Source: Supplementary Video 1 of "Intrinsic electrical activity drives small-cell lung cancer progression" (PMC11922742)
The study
The authors compare two kinds of SCLC cell, neuroendocrine (NE) and non-neuroendocrine, in mouse and human cell lines and tumours. They use patch-clamp recording, calcium imaging and metabolic tests to ask whether the cells are electrically active and whether this matters for the cancer.

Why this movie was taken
It is part of the basic description of NE cells in culture. The cells are the mouse NE line AD984LN_fl, derived from a lymph node metastasis in a mouse lacking Trp53 and Rb1; the line grows as floating aggregates or attached to a coated dish. The cells carry the genetically encoded calcium sensor GCaMP6m, shown in greyscale (brighter when calcium rises). No stimulus is described for this movie. There is one panel, with no printed clock or scale bar. The general methods give one image every 2 s for 5 min for calcium imaging in dishes, but it is unsure whether this applies here.

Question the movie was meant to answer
What does calcium do over time in unstimulated NE cells, and how do cells in the same culture compare?

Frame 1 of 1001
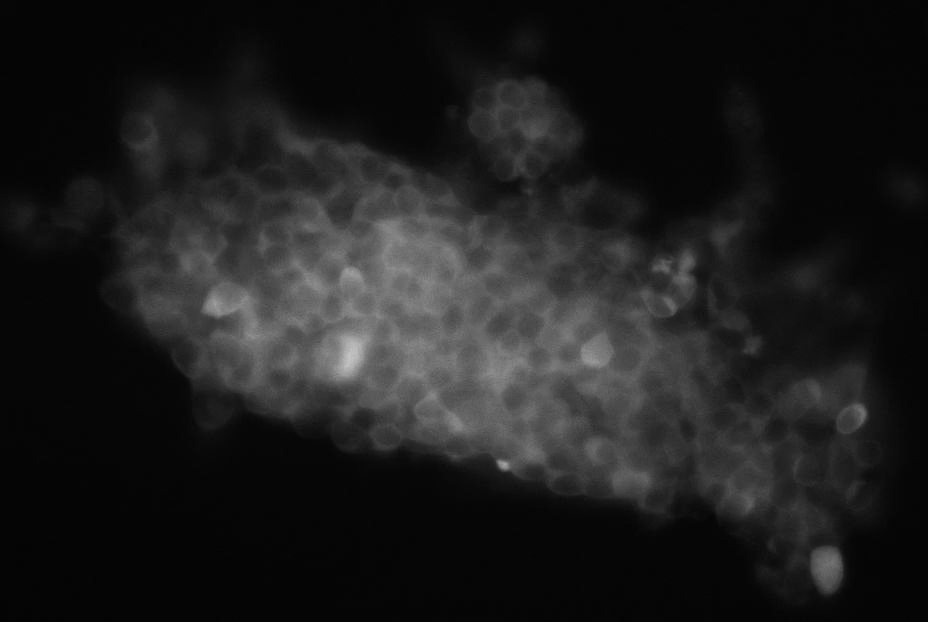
These tumour cells have grown as a cohesive, multilayered aggregate, with a smaller cluster beside it, the clumped habit typical of neuroendocrine SCLC. Neuroendocrine cells resemble their presumed airway precursors in that they often carry voltage-gated sodium, potassium and calcium channels. In such excitable cells, depolarisation opens calcium channels, cytosolic calcium jumps, and pumps and exchangers in the plasma membrane and ER then bring it back down. GCaMP6m reports that rise, though it lags behind single spikes, so it reads calcium and not voltage itself. With no stimulus described, the movie asks whether these cells generate calcium events by themselves, and whether neighbours fire alone or together.

At this moment most cells probably sit near resting calcium: their cytoplasm forms dim, thin rims around dark, large nuclei, as expected for a sensor largely kept out of the nucleus. A handful stand out, including a very bright cell within the left half of the aggregate and several scattered single cells, while their immediate neighbours stay dim. They may be caught mid-transient, but one frame cannot separate that from high sensor expression. The evenly filled cell at the aggregate's far tip, with no dark nucleus, could instead be damaged and calcium-loaded. The diffuse glow in the thick centre is partly out-of-focus cells, so brightness there is not evidence of higher calcium.

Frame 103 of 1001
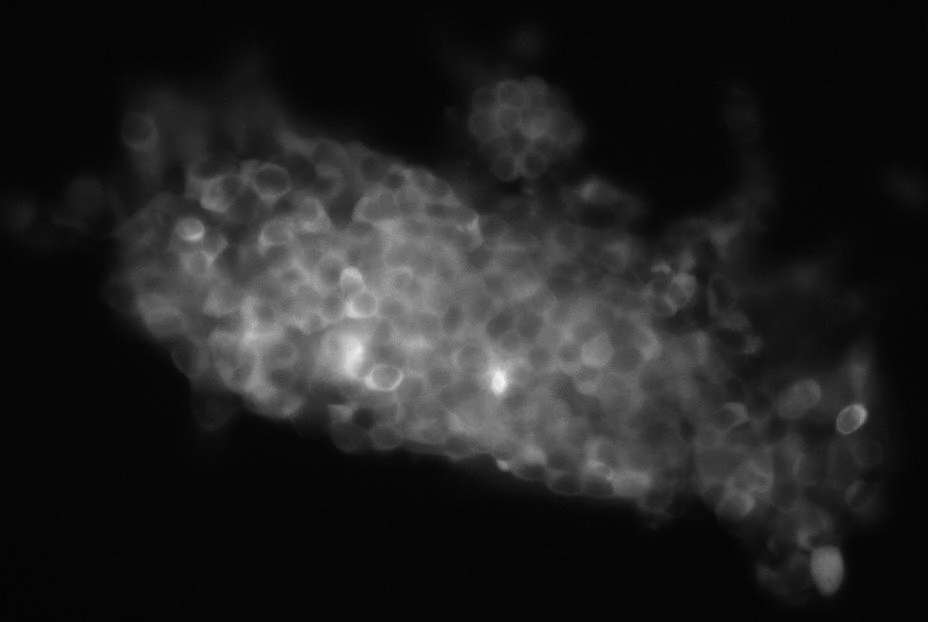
These neuroendocrine cells are raising and lowering cytosolic calcium without any described stimulus, each largely on its own schedule. On the left flank, a cell that was bright at the start fades over the first half of the interval, which supports a transient rather than just high sensor expression, whereas a bright cell right of centre hardly changes. Meanwhile a nearby patch climbs and then partly subsides, a cell deeper in brightens later and stays up, and a cell near the middle flares only late. A cell beside the very bright left-half one becomes a bright ring at the end. Rims brighten around nuclei that stay dark, as expected for a cytosolic rise.

Most neighbours do not follow, so no wave crosses the aggregate, although many cells toward the upper left brighten over the same stretch. That could be loose local coupling, shared secreted signals or a small focus change. Bursts of spikes opening calcium channels could drive the rises, but ER release would look similar. The very bright left-half cell and the tip cell stay bright, so sustained calcium or high expression fits them better than a brief transient.

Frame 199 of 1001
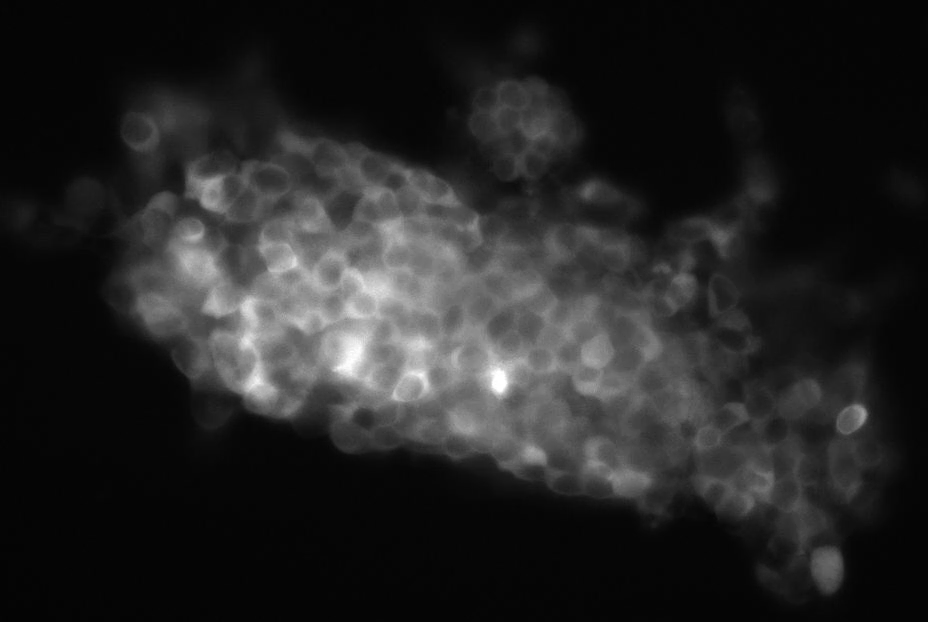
Calcium activity is becoming concentrated in the left half of the aggregate, yet individual cells there still switch on and off at different times. The bright-rimmed cell beside the persistently bright one loses its signal by about the middle of the interval. The cell next to it then rises progressively to the end, while another, nearer the upper left, brightens only at the end. Patches along the left flank climb earlier and stay raised, which suggests sustained or repeated calcium entry, or slow clearance, rather than single brief spikes.

The small cluster and the tip cell barely change, which argues against brighter illumination. Nuclear outlines sharpen and shift on the left, however, so cell movement or refocusing may contribute to the regional gain. The sequential neighbours could reflect contact or secreted signals, but one pair may be coincidence, and no wave spreads. The mid-aggregate cell I called a late flare dips, then brightens again, so its calcium probably stays high and fluctuates.

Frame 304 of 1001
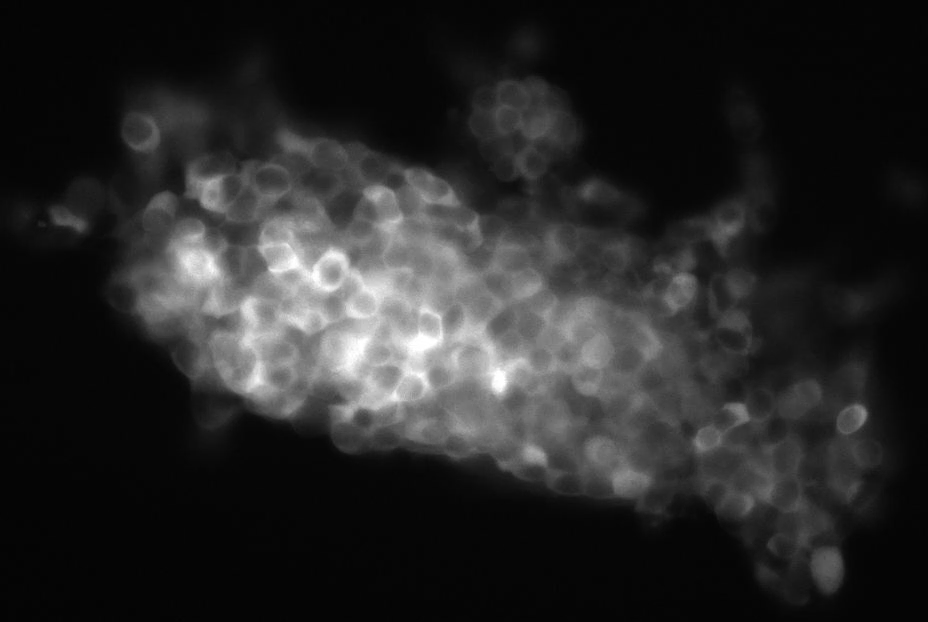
Individual neuroendocrine cells keep producing calcium rises of different shapes, so the aggregate holds a mix of spontaneous activity patterns. In the left half, one cell brightens, dips, brightens again and is declining by the end, which suggests repeated bursts of calcium entry or release separated by clearance. Its close neighbour instead climbs steadily from early in the interval to a strong ring around its dark nucleus and stays high. A third cell, nearer the middle, switches on early and remains raised.

The two neighbours overlap only in part: the first had already reached one peak while the second was still climbing, and it then fell while the second kept rising. That fits separate triggers, perhaps with weak contact or secreted signalling between them. A cell detached from the left flank also lights up midway, so contact with the main aggregate is probably not required, although it could have drifted into focus. The very bright mid-aggregate cell and the long-bright cell to its left stay near their peak, so they still fit prolonged calcium or high sensor expression, while several small patches in the far half fade.

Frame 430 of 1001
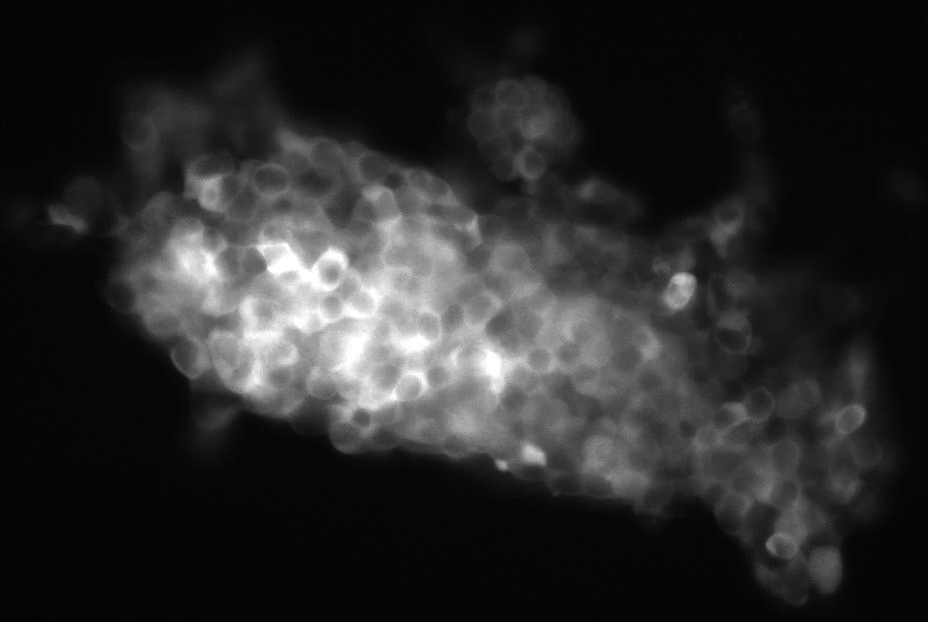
The pair of neighbouring cells in the left half now hold high calcium together, though they reached it separately. The cell that was declining falls further at first, then climbs again from about mid-interval to its brightest level yet. Its ringed neighbour stays raised throughout. A renewed rise after a dip fits another round of calcium entry or store release outpacing clearance. Because the ringed cell was high while the other fell, its raised calcium alone is not enough to drive its neighbour. The strip between them also brightens, which could be a thin cell or overlapping cytoplasm, so contact signalling remains only possible.

Elsewhere, a cell on the upper right edge brightens progressively and a small one near the far tip switches on, so activity is not confined to the left. The small cluster, until now unchanging, joins in: a central cell there rises by about a quarter from about mid-interval and then mostly subsides, while most cells around it stay dim. An isolated ringed cell off the upper left fades early, but its outline also blurs, so loss of focus could explain it, and defocus may likewise add to the left-half glow.

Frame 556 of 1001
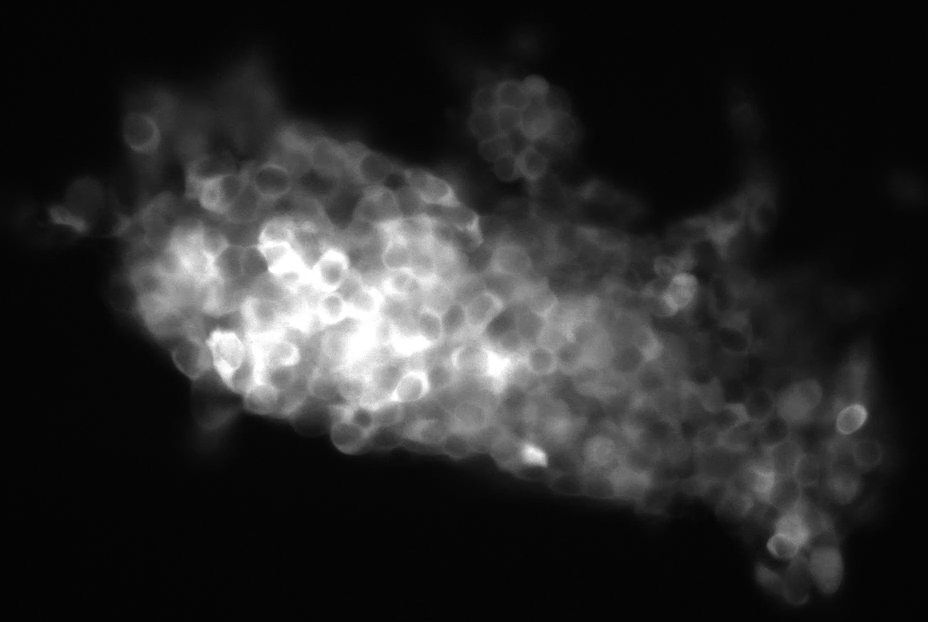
Another neuroendocrine cell on the lower left flank now enters a slow, sustained calcium rise. It is only moderately bright at first, climbs from about mid-interval and ends among the brightest cells, while the cell just outside it stays dim. Such a gradual climb fits repeated entry or release outpacing clearance better than one brief spike. Its signal fills most of the cell rather than a thin rim, so cytoplasm may overlie its nucleus, or it may be becoming damaged and calcium-loaded.

The small cluster shows the opposite, a short reversible event: one cell on its left side lights up over about 40 frames, peaks soon after mid-interval and has largely faded by the end, while most of its neighbours do not follow. The established left-half pair stays high, and a ring just above its left member brightens late. That late neighbour could reflect contact or secreted signalling, but it is one case and no wave spreads. The upper-right-edge cell instead fades from early in the interval, completing a slow rise and fall, although its changing outline means movement may contribute. The isolated upper-left ring returns with a sharper outline, strengthening the focus explanation for its earlier loss.

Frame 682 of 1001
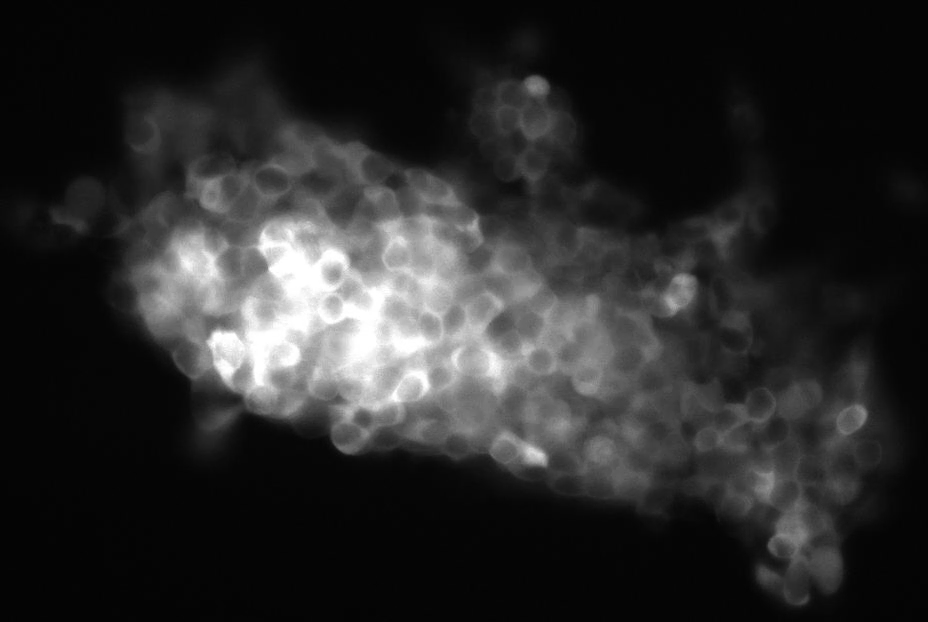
A strong spontaneous calcium rise now appears in the small cluster, in a cell that had been quiet: its outermost cell brightens over the first half of the interval and stays raised, while the cells touching it remain dim. The lack of response in its sister cells makes brighter illumination or a shared soluble trigger unlikely, and shows that contact with an active cell is not enough to recruit a neighbour. The cell's signal fills it evenly, so cytoplasm may overlie its nucleus, or it may be damaged and calcium-loaded.

Near the far tip, another cell runs through a whole event alone: it lights up as a clear ring within the first few tens of frames and is back near its starting level before the end, so clearance there keeps up well. On the aggregate's lower edge, a cell beside a persistently bright one becomes a clear ring from about mid-interval, and another ring near the far tip appears late. The very bright mid-aggregate cell meanwhile loses some of its signal gradually, probably as clearance outpaces entry or release, although movement could contribute. The left-half pair stays high, but its display is near saturation, so further rises or small oscillations there could be hidden.

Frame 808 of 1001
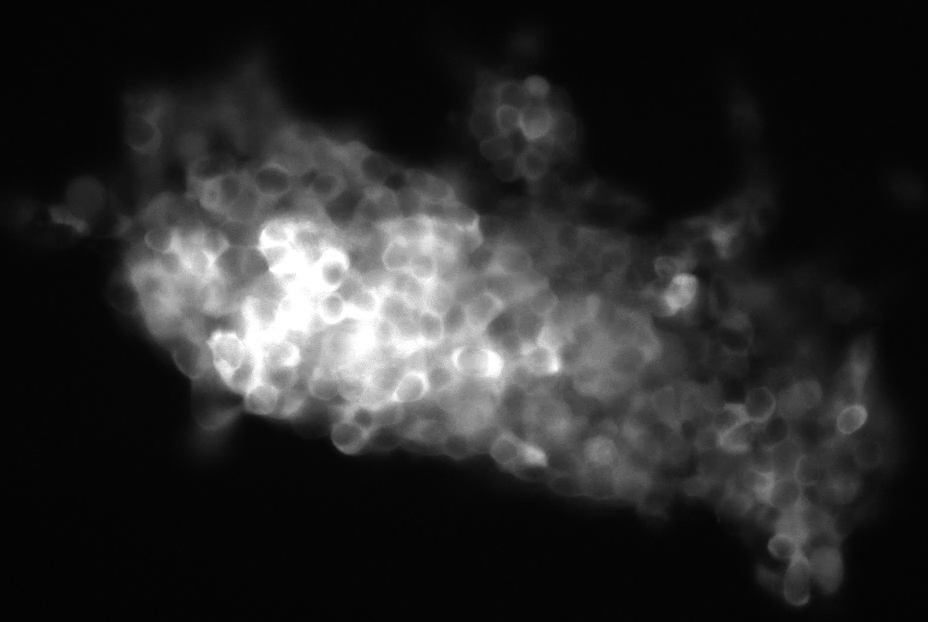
Two touching neuroendocrine cells in the middle of the aggregate now raise their calcium almost together, after a nearby cell toward the left had already begun to climb. That first cell brightens gradually from early in the interval, until bright cytoplasm caps both sides of its darker nucleus. A second cell, a short distance toward the far tip, stays dim until late, then brightens fairly quickly, mostly along its outer side, and the cell touching it on its upper side rises over the same two dozen frames. The second cell's unevenness more likely reflects thicker cytoplasm there than a local calcium signal. The matched onsets are the best sign so far of local coupling, through contact, secreted signals or a shared input. The match ends quickly, however: the touching cell partly falls back while the second keeps climbing. Other cells around them do not join, so no wave spreads, and chance remains possible.

The small cluster's outermost cell fades unevenly, with a partial second rise on the way down, so it was probably a long, reversible calcium event, which weakens my earlier suggestion of damage. The cell beneath it becomes brighter and more sharply ringed as the other declines; sharper outlines in the cluster mean focus may contribute. A patch toward the far tip brightens around mid-interval and stays up, so new activity still appears well outside the left half. The left-half pair remains high, but near-saturated.

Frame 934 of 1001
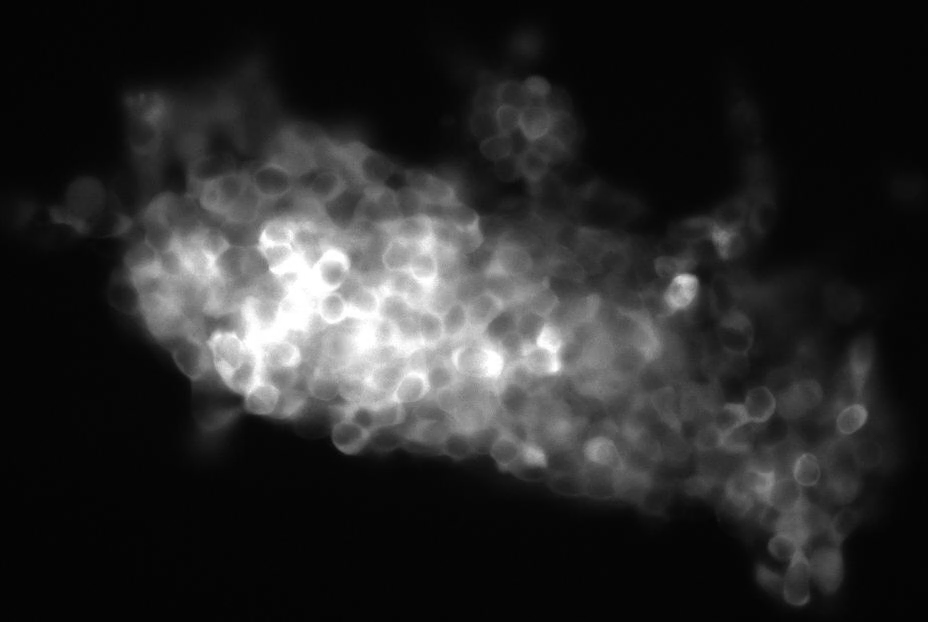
Calcium rises are still starting in some cells while others decline, so the aggregate is not settling into one shared state. In the middle, the later cell of the sequential pair stays high, and the cell touching it on its upper side, which had dipped, climbs again over the interval to its brightest level. Both cells are now raised together, so contact or a secreted signal could link them, but no onward spread is seen. The first cell of that pair stays bright with little change. In the small cluster, a cell left of the centre strengthens into a clear ring and then fades, again without recruiting the whole cluster.

Near the far tip, the cell that made a short, complete event earlier becomes a clear ring again early in the interval and this time stays raised, so one cell can produce events of different length. A nearby bright patch subsides. The upper-right-edge cell also brightens again, suggesting that its slow rise can recur, although focus may contribute. In the left-half pair, the left member dims enough for nuclear outlines to re-emerge, and its ringed neighbour declines only slightly. Clearance is probably starting to overtake entry or release there, but both remain near saturation, so their true difference cannot be judged.

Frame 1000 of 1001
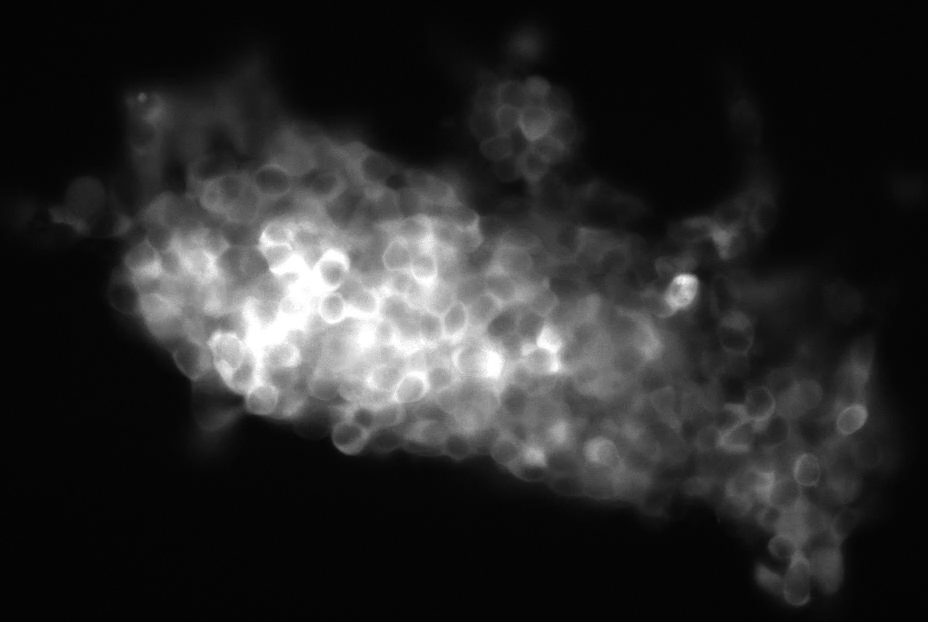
The neuroendocrine cells end the recording still changing calcium one by one, mostly slowly. Between the left-half pair and the sequential mid-aggregate pair, a cell brightens gradually into a clear ring around its dark nucleus, as entry or release probably outpaces clearance. Outlines near it also sharpen slightly, so focus may add to this. A left-flank cell becomes a ring late, while one ringed cell toward the far tip fades. The sequential pair and the cell touching it stay bright, and still no rise spreads beyond them. The small cluster stays quiet.

Across the movie, unstimulated cells of one line therefore range from quiet to repeatedly or persistently raised, with no aggregate-wide synchrony. Intrinsic excitability could explain this, since sister cells in the same medium differ, but local signalling is not excluded. GCaMP6m alone cannot show whether action potentials or ER stores drive these slow rises; voltage recording or channel block would be needed.

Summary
Neuroendocrine SCLC cells often carry voltage-gated channels (PMC2361510). Depolarisation can admit calcium, ER stores can release it, and pumps then clear it. GCaMP6m reports the balance, not voltage. Real time is uncertain: at 2 s per image, 1001 frames would last about 33 minutes, not 5, while the paper's carbachol movie of the same line prints 0.2 s per frame, which would give about 3 minutes. I therefore give frame numbers.

At frame 1 most cells were dim and a few bright. By frame 199 many left-half cells had brightened, with neighbours rising at different times. From about 304 to 430, two left-half neighbours rose separately and then stayed high together. By 556 a lower-left-flank cell had joined them, while the upper-right-edge cell had risen and partly faded; it brightened again by 1000. In the small cluster, single cells rose and fell at different times from about 360, the strongest between 541 and 830. A far-tip cell lit briefly near 585 and again from about 830. Between 753 and 777, two touching mid-aggregate cells rose together, the clearest matched pair, then briefly diverged. At the end, some cells were still brightening and others fading, with no wave seen.

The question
The movie answers this partly. Unstimulated cells of this line do change their calcium, often slowly, and some rise repeatedly. Sister cells range from quiet to persistently raised. Average left-half brightness rises by about 40% by frame 199 and nearly doubles by about 600, then holds. The small cluster ends within about 5% of where it began and empty background does not rise, which argues against brighter illumination.

Neighbours mostly act separately. At most about 5% of the cell area brightened clearly within any 20 frames, against about 17% in the paper's spheroid movie of the same line, whose title describes spontaneous propagating waves; differing time bases make this a rough comparison. The matched pair and the regional gain leave local coupling possible. Reversible rises typically last about 100 frames at half height, and a check of every second frame found no convincing brief spikes. Focus shifts, overlapping layers, unequal sensor expression and saturation prevent reliable rates or amplitudes. With no channel block or non-neuroendocrine cells, the movie shows neither the mechanism nor whether the activity is specific to neuroendocrine cells.

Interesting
First, the left half of the aggregate gains calcium signal and largely keeps it (frames 1, 199, 556), while the small cluster gains little. Local secreted signals, contact, metabolic stress or imaging light could cause this. I am moderately confident in the pattern, less in a calcium cause, because outlines on the left sharpen early on, so focus changes. Confocal imaging with a calcium-insensitive reference protein, varied light dose and medium perfusion would test it.

Second, rise length varies widely: the left-half pair stays raised for hundreds of frames (556 to 1000), while a far-tip cell makes one short event near 585 and a longer one from 830. Sustained spiking, store-operated entry or slow clearance could explain the long ones. I am fairly confident of the range, but not of the source. Faster imaging with simultaneous patch clamp, tetrodotoxin, calcium-channel block and store depletion would separate these.

Third, the evenly filled tip cell steadily loses about a third of its brightness (103 to 1000) while a neighbour gains a clearer outline. In injured neurons, GCaMP filling of the nucleus marks calcium overload (PMC11232372), so it could be a dying cell leaking sensor, but bleaching, falling calcium or movement out of focus would look similar. My confidence is low; a membrane-integrity dye with z-stacks would help.

